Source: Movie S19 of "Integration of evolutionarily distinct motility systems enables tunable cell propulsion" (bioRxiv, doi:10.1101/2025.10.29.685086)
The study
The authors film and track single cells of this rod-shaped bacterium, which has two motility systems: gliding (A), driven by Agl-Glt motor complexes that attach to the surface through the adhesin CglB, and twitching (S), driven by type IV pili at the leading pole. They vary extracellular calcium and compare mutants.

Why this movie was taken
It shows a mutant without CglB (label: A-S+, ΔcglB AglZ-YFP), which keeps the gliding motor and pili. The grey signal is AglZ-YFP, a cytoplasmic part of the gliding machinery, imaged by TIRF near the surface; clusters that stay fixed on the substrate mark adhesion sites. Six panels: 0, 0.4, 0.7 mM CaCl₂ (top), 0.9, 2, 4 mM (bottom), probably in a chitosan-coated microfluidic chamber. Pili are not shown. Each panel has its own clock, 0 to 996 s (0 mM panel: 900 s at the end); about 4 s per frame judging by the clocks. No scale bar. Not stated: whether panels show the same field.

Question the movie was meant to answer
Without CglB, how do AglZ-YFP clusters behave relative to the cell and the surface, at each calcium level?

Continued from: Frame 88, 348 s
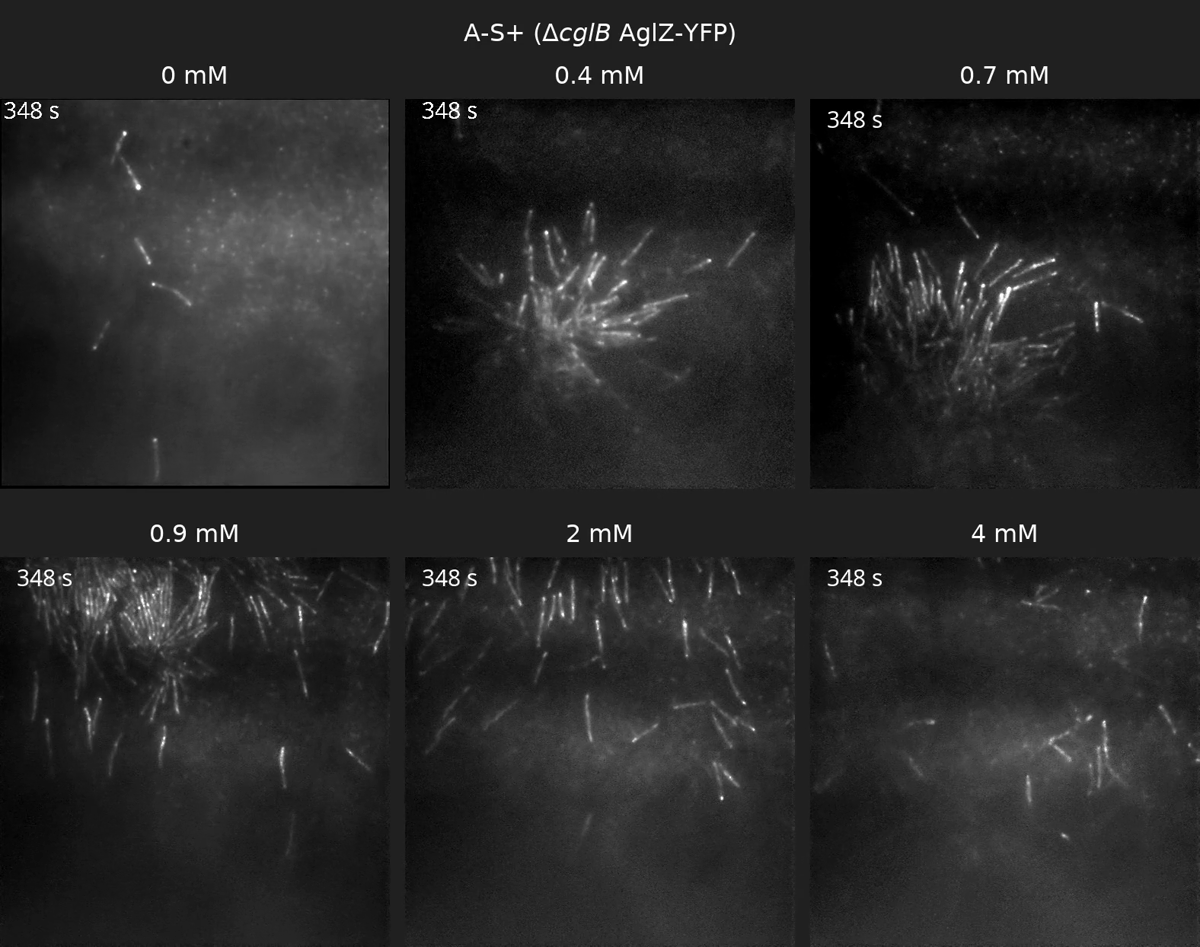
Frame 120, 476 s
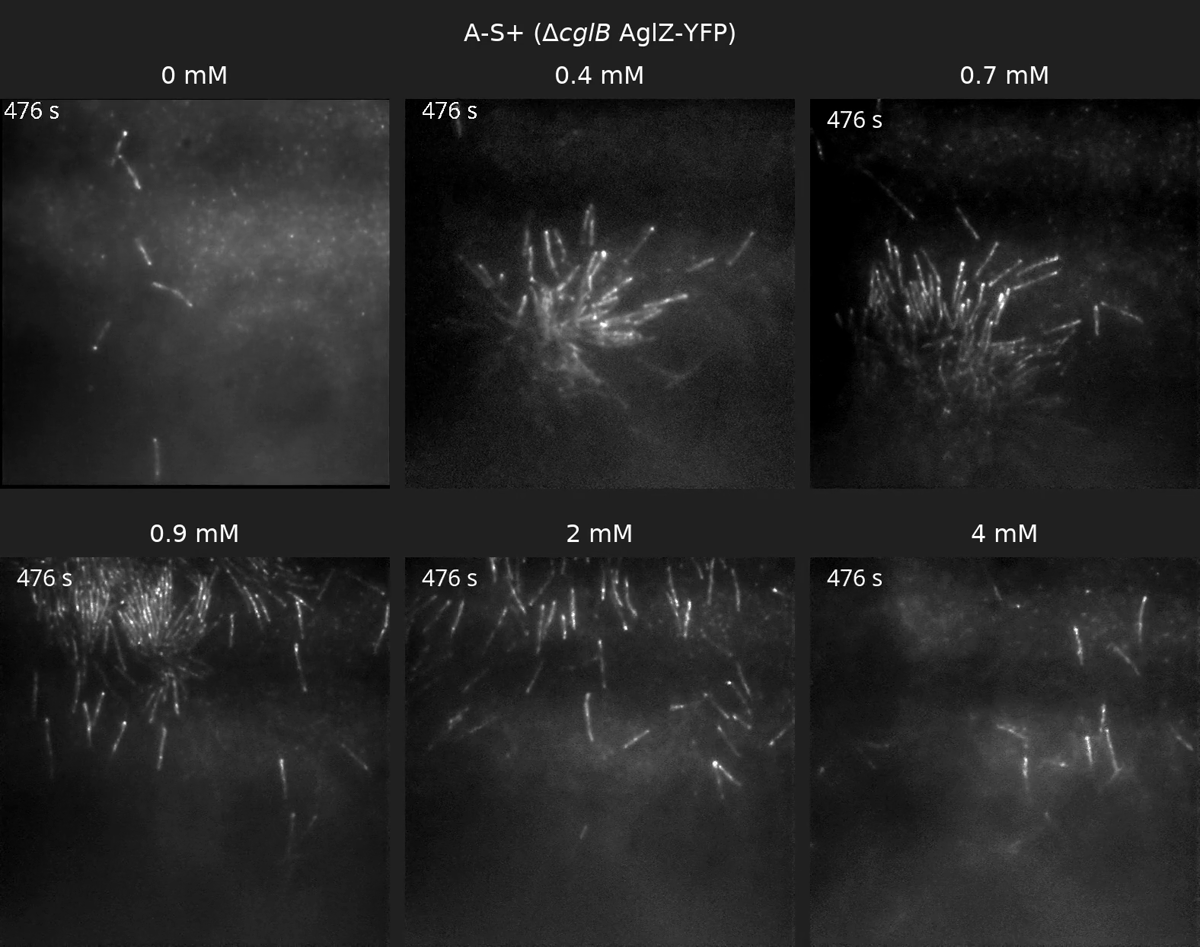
AglZ clusters now run most of the length of nearly stationary cells at several calcium levels. In one 0.7 mM fan cell they travel from a bright end almost to the far end during this interval, and at 2 mM a bright cluster crosses most of a slowly shifting cell from about 450 s. Because the clusters move while their cells hardly do, they are not anchored to the substrate. At 0 mM, one of the upper pair loses its bright lower pole after about 410 s and regains signal at its upper end, and the curved cell's spot leaves the end it had held, so polarity keeps changing in resting cells.

At 4 mM, a rod comes into view beside the main group between 424 and 440 s, brightest at one pole, then advances a little with that pole in front. It probably entered the TIRF layer and began to crawl. Nearby, a small AglZ-YFP spot creeps steadily without much visible body, probably the front pole of a tilted cell. Another neighbour stays almost in place throughout, so contact without CglB can last minutes.

At 2 mM, the low V-shaped pair loses its outer polar spot as a strong one builds where the ends meet, perhaps another polarity switch.

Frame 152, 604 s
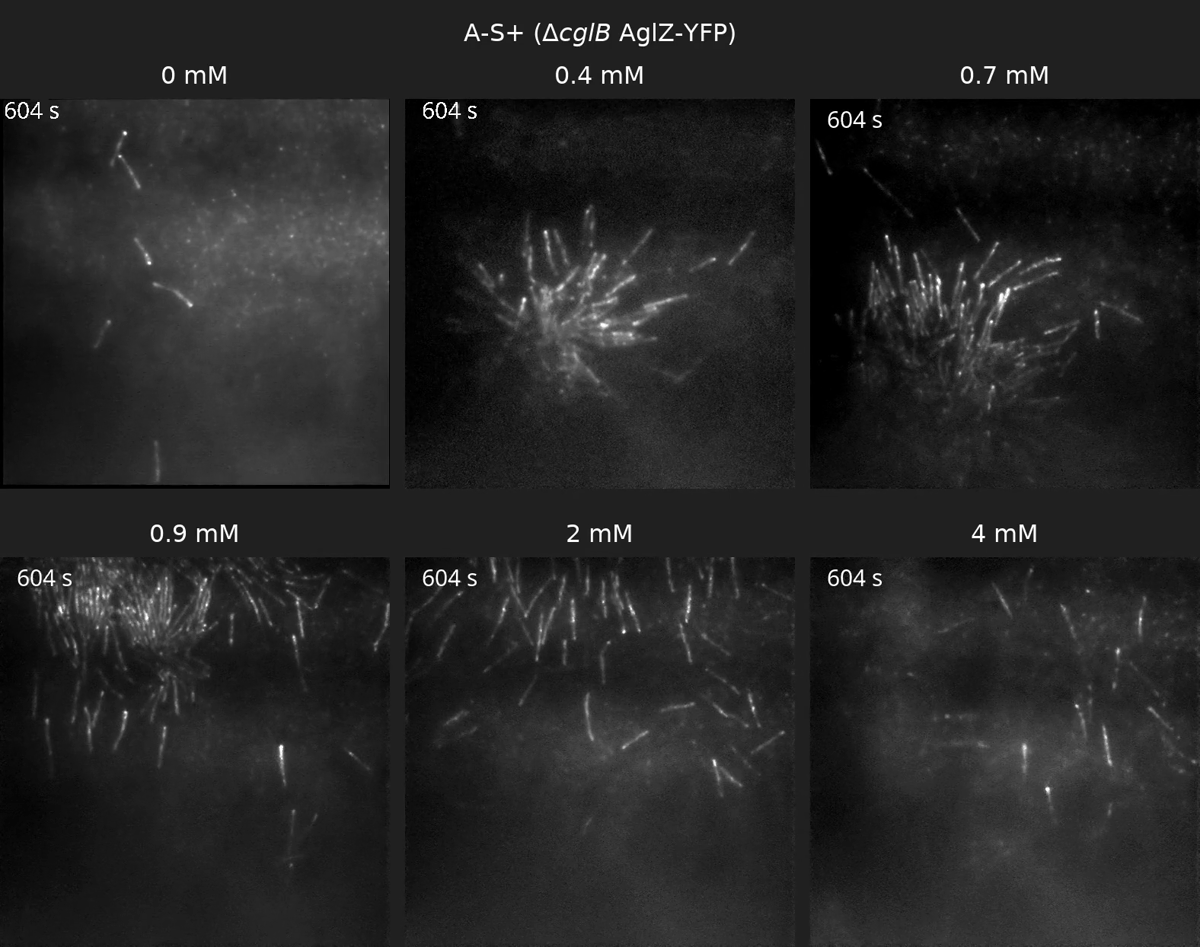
One cell at 0.9 mM shows what an ungripped motor does when a cell changes direction. This scattered rod below the dense group stops drifting one way at about 480–500 s and slowly returns, now with AglZ-YFP concentrated at the new front. Clusters along its body then run the opposite way to before, toward the new rear, so the motors appear to re-form with the new polarity while still slipping over the substrate. In one 0.7 mM cell, clusters also run opposite to their earlier direction, here without clear travel.

At 0 mM, the low, isolated cell loses its lower spot by about 560 s and ends with a growing one at its upper end. The curved cell is marked mainly at the end that had been weak. Polarity switching thus continues in cells that make no progress.

At 4 mM, a cell with a strong AglZ-YFP pole creeps that pole first by nearly a body length, and its initially faint body becomes visible behind it. The moving polar spot belongs to the cell, not to the substrate; pilus pulling from a tilted front is probable. A nearby cell holds its place while its polar cluster brightens around 540 s and then weakens. The fans, and most cells at 0.9 and 2 mM, largely stay put.

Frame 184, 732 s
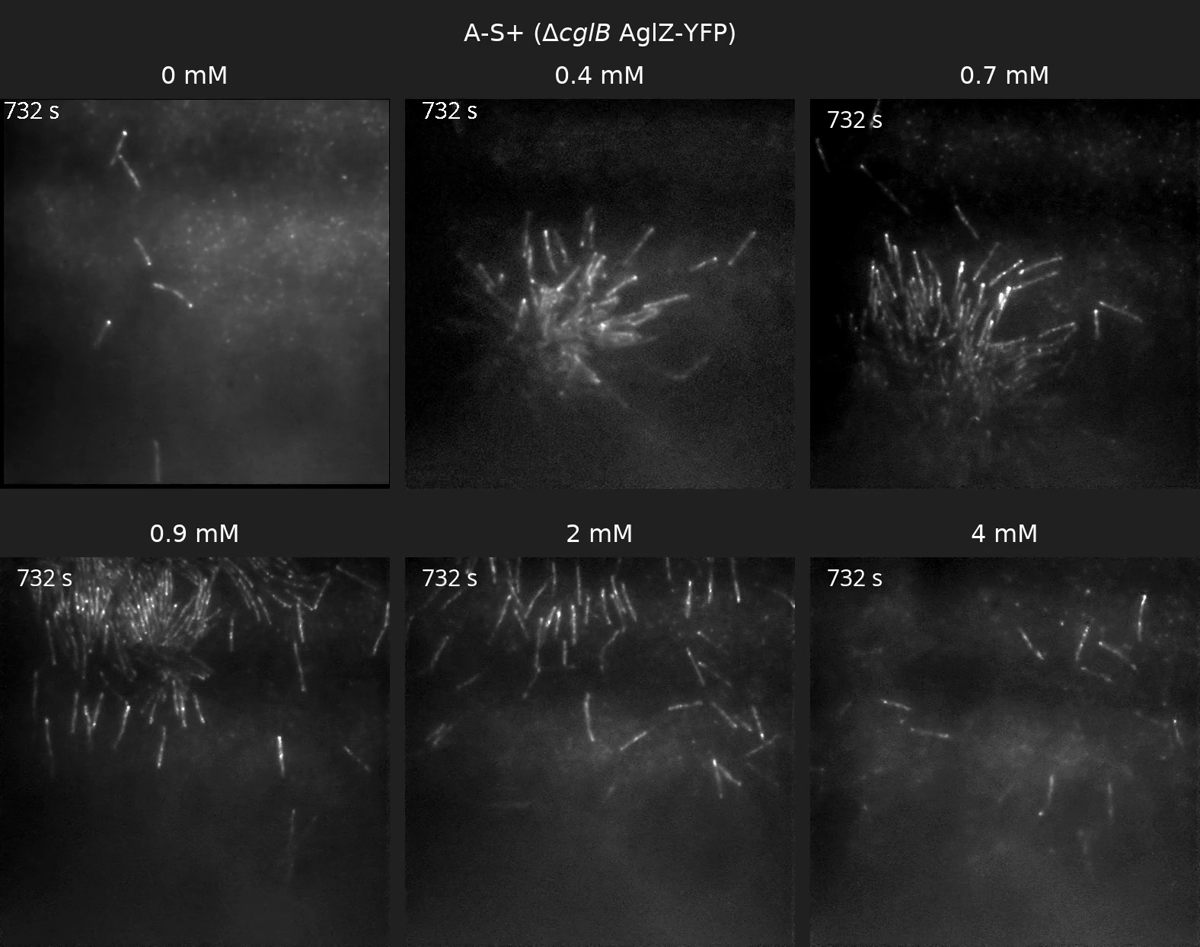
Cells at 4 mM make sustained journeys, showing that loss of CglB leaves active surface movement possible. One rod travels along its long axis for well over a body length, with AglZ-YFP at its front at times, while a neighbour moves the opposite way. Such divergent paths are hard to explain by uniform flow and favour pilus pulling.

Clusters along the bodies behave differently from the front spots. In a rod that covers a body length in about 80–120 s, they slip rearward relative to the cell almost as fast as it advances, so for tens of seconds they hold nearly the same place on the substrate. Anchored complexes would look like this, but so would free-running motors whose rearward speed happens to match the cell's. Clusters moving along resting cells show that they can run without grip; whether some contact remains in travelling cells is open.

One rod stops and turns back at about 720 s, its AglZ-YFP concentrated at the new front by 728 s. Another creeps bright pole first, then loses that cluster and gains one at the opposite end by 732 s, probably a polarity switch.

At 0 mM, the curved cell changes its brighter pole twice without moving, and the isolated cell strengthens its new pole. The fans and most cells at 0.9 and 2 mM largely hold.

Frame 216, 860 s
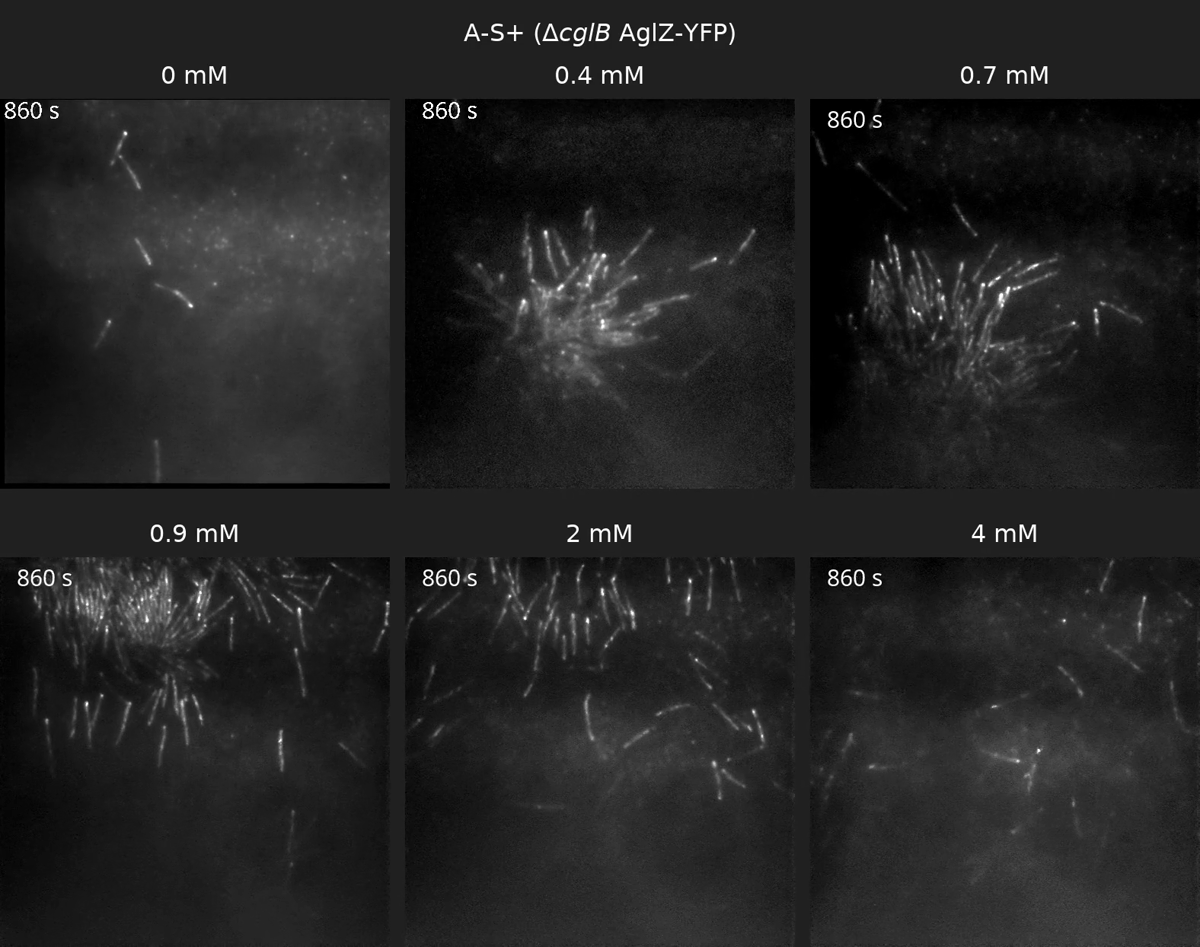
A resting cell at 0 mM gives the clearest view of an unanchored gliding complex. A bright AglZ-YFP cluster leaves the brighter pole of the straight cell at about 765 s and runs toward mid-body by 820 s, dimming as it goes, while the cell stays in place. In one cell of the upper pair a cluster also moves slowly along the body, away from the end that holds a polar spot. These complexes move relative to both cell and surface, as motors lacking their adhesin should. The isolated cell keeps its switched polarity, though dimmer.

At 4 mM, cells keep redistributing, and a new loose group forms mid-field. One arrival can be followed: the rod that has reversed travels about two body lengths and joins the group, clusters along its body staying close to the same places on the substrate for part of the run. Another rod advances into the group with AglZ-YFP bright at its front by 840 s. Pili can attach to neighbouring cells and draw them together in *M. xanthus*, but contact by chance is possible. One nearby rod stays almost in place as its strong polar signal weakens.

At 2 mM, displacements stay small, and the crowded groups at 0.4–0.9 mM hold.

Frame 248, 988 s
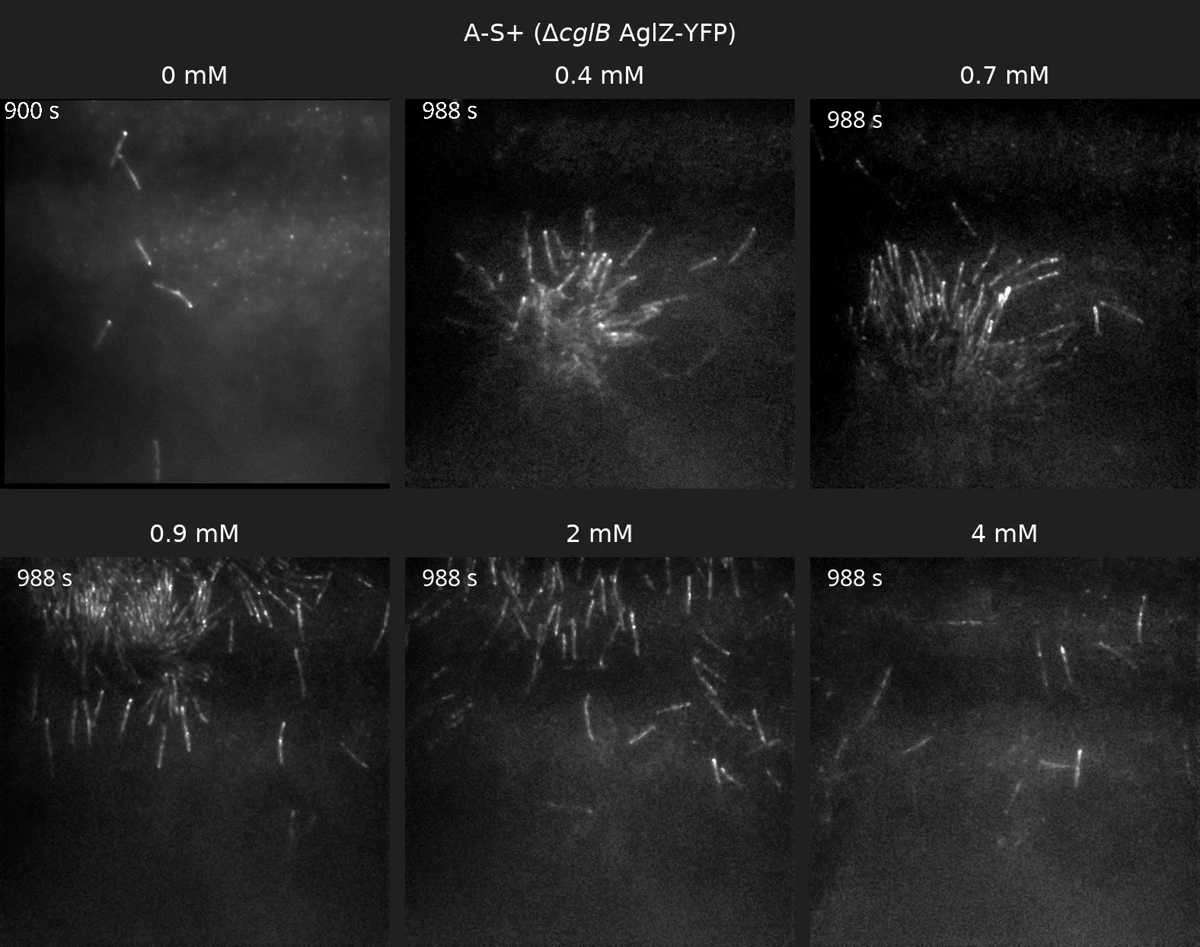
Several rods at 4 mM now travel actively and independently, which fits twitching without CglB. One leaves the mid-field group along its long axis and covers several body lengths, with its AglZ-YFP-bright pole in front at the start. Another heads steadily away in a different direction, and two more creep along their own axes, each with a front cluster that is bright for part of the run. Uniform flow cannot explain such divergent paths; pilus retraction probably can, though pili are not labelled.

The front clusters advance with their cells, and one dims while its cell keeps moving, so steady travel does not require a strong cluster. Weaker clusters along some of these bodies drop back as the cell advances and stay near the same place on the substrate for a short time. That alone does not prove anchoring, since an ungripped motor running rearward at the cell's own speed would do the same.

At 2 mM, clusters in an extending or slowly shifting cell run rearward over the substrate, which grip would prevent. Most cells at 0.4–2 mM hold, apart from a rod at 0.9 mM that keeps creeping bright pole first. The 0 mM recording stops at 900 s, so its later stillness carries no information.

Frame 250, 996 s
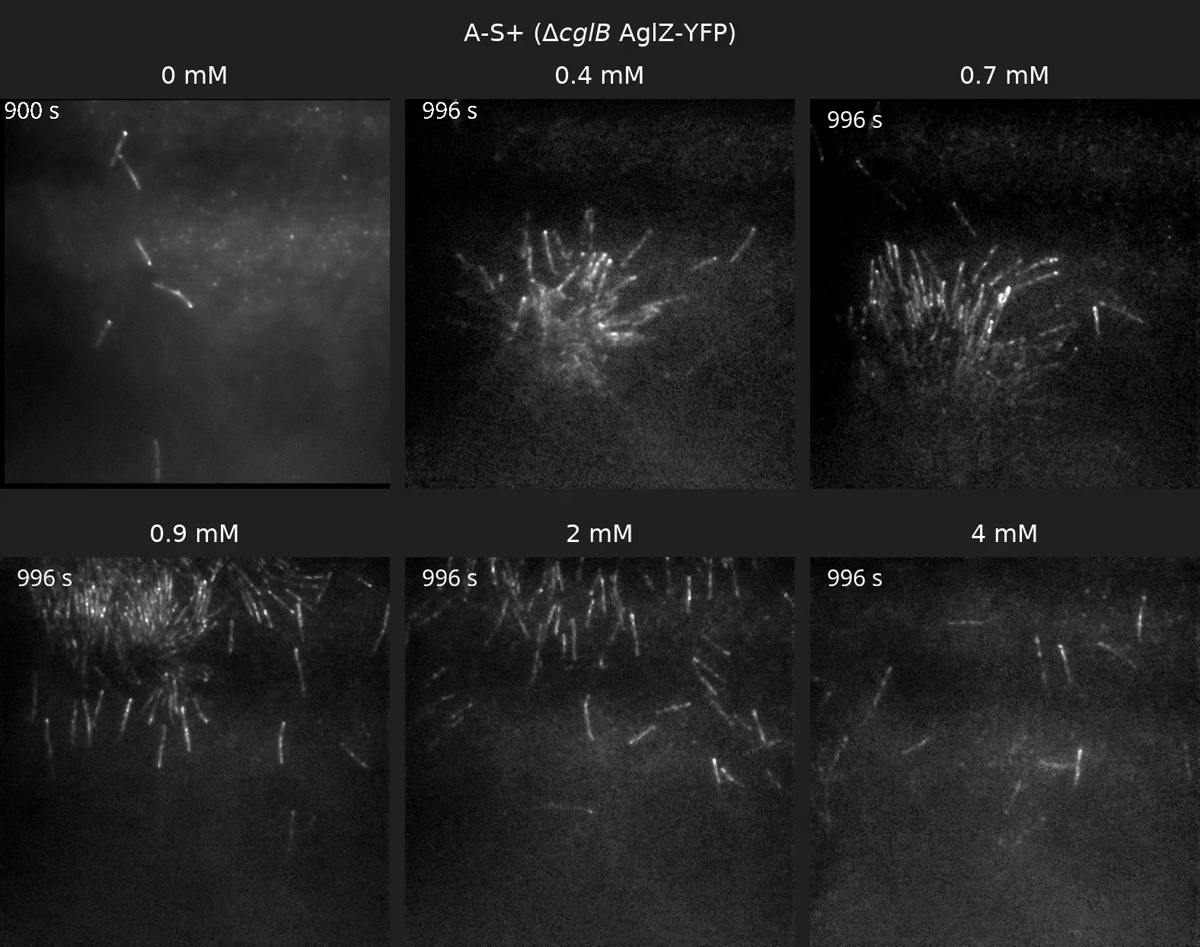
The cells do not visibly travel in these last eight seconds. At 4 mM, the recently active rods hold their positions with AglZ-YFP still at their poles, apart from brightness changes no larger than flicker. So short a pause fits intermittent twitching as well as settling, and without displacement it adds no anchoring test. The fans at 0.4 and 0.7 mM and the cells at 0.9 and 2 mM also keep their arrangement.

Taken together, the movie shows that AglZ clusters form, run along the body and repeatedly change poles without CglB. The clearest evidence against anchoring comes from resting or slow cells at 0–2 mM, where clusters travel toward the far pole while the body hardly moves. That agrees with CglB being needed to couple a working motor to the surface, with pili the probable source of the remaining movement. In travelling cells at 4 mM the front clusters move with the cell, but body clusters slip back and can stay nearly fixed on the substrate for tens of seconds. Matching speeds or some residual contact could explain this, so the movie does not settle whether grip is entirely lost at high calcium.

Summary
*M. xanthus* places AglZ at its leading pole as part of the gliding machinery, and CglB normally lets the motor grip the substrate. Without it, AglZ-YFP clusters still formed at every calcium level from 0 s. At 0 mM, cells stayed in place to 900 s, yet clusters ran along their bodies and AglZ changed poles, as in the curved cell at about 64, 300, 476, 624 and 724 s. Clusters also ran along resting or slow cells at 0.4–2 mM, at a pace equal to a body length in roughly two to four minutes. The fans at 0.4 and 0.7 mM and the dense group at 0.9 mM kept their layout with local shifts; one 0.9 mM rod turned back at about 480–500 s. Cells at 2 mM were gradually rearranged, and at 4 mM they appeared, faded and pivoted, while some travelled a body length or more from 76 s onward. Their divergent paths fit pilus pulling better than uniform flow.

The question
Largely answered for resting cells, less so for travelling ones. Without CglB, clusters in resting or slow cells at 0–2 mM moved along the body, and so over the substrate, usually away from a bright pole. Running clusters were detected in about half of the slow-cell recordings at 0–2 mM, against about 15% in the companion movie of CglB-carrying cells without pili, where clusters mostly stayed put. So the motor runs but does not hold the surface, even without added calcium. In travelling cells, mainly at 4 mM (around 600–740 s and 860–930 s), the front cluster moved with the cell, while body clusters slipped back and could stay nearly fixed on the substrate for tens of seconds. A free motor running rearward at the cell's own speed would give this, but residual contact is not excluded. Few slow cells at 4 mM, crowding and one field per condition prevent a clean comparison across calcium.

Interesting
1. AglZ changes poles in stationary cells. At 0 mM the curved cell switches about five times, the low, isolated cell at about 296 and 556 s, and both cells of the upper pair between 110 and 140 s. Reversal signalling may cycle without traction or travel. I am sure of the switches, less of their cause. Test: image MglA with AglZ in this mutant, with and without Frz.

2. When the 0.9 mM rod turned back, its clusters reversed too, running toward the new rear. The direction of ungripped motors probably follows polarity. Confidence is moderate, from one well-followed cell. Test: measure cluster direction against MglA position in many cells.

3. Body clusters in travelling 4 mM cells move rearward at nearly the cell's speed. This may be coincidence or remaining drag on the surface. Test: compare cluster and cell speeds over a wide range of travel speeds. Free motors should keep their speed relative to the cell; anchored ones should match it to travel.

4. Cells at 0 mM hold position for 15 minutes without CglB or added calcium, so something else retains them. Test: delete pili or surface polysaccharide, then apply calibrated flow.

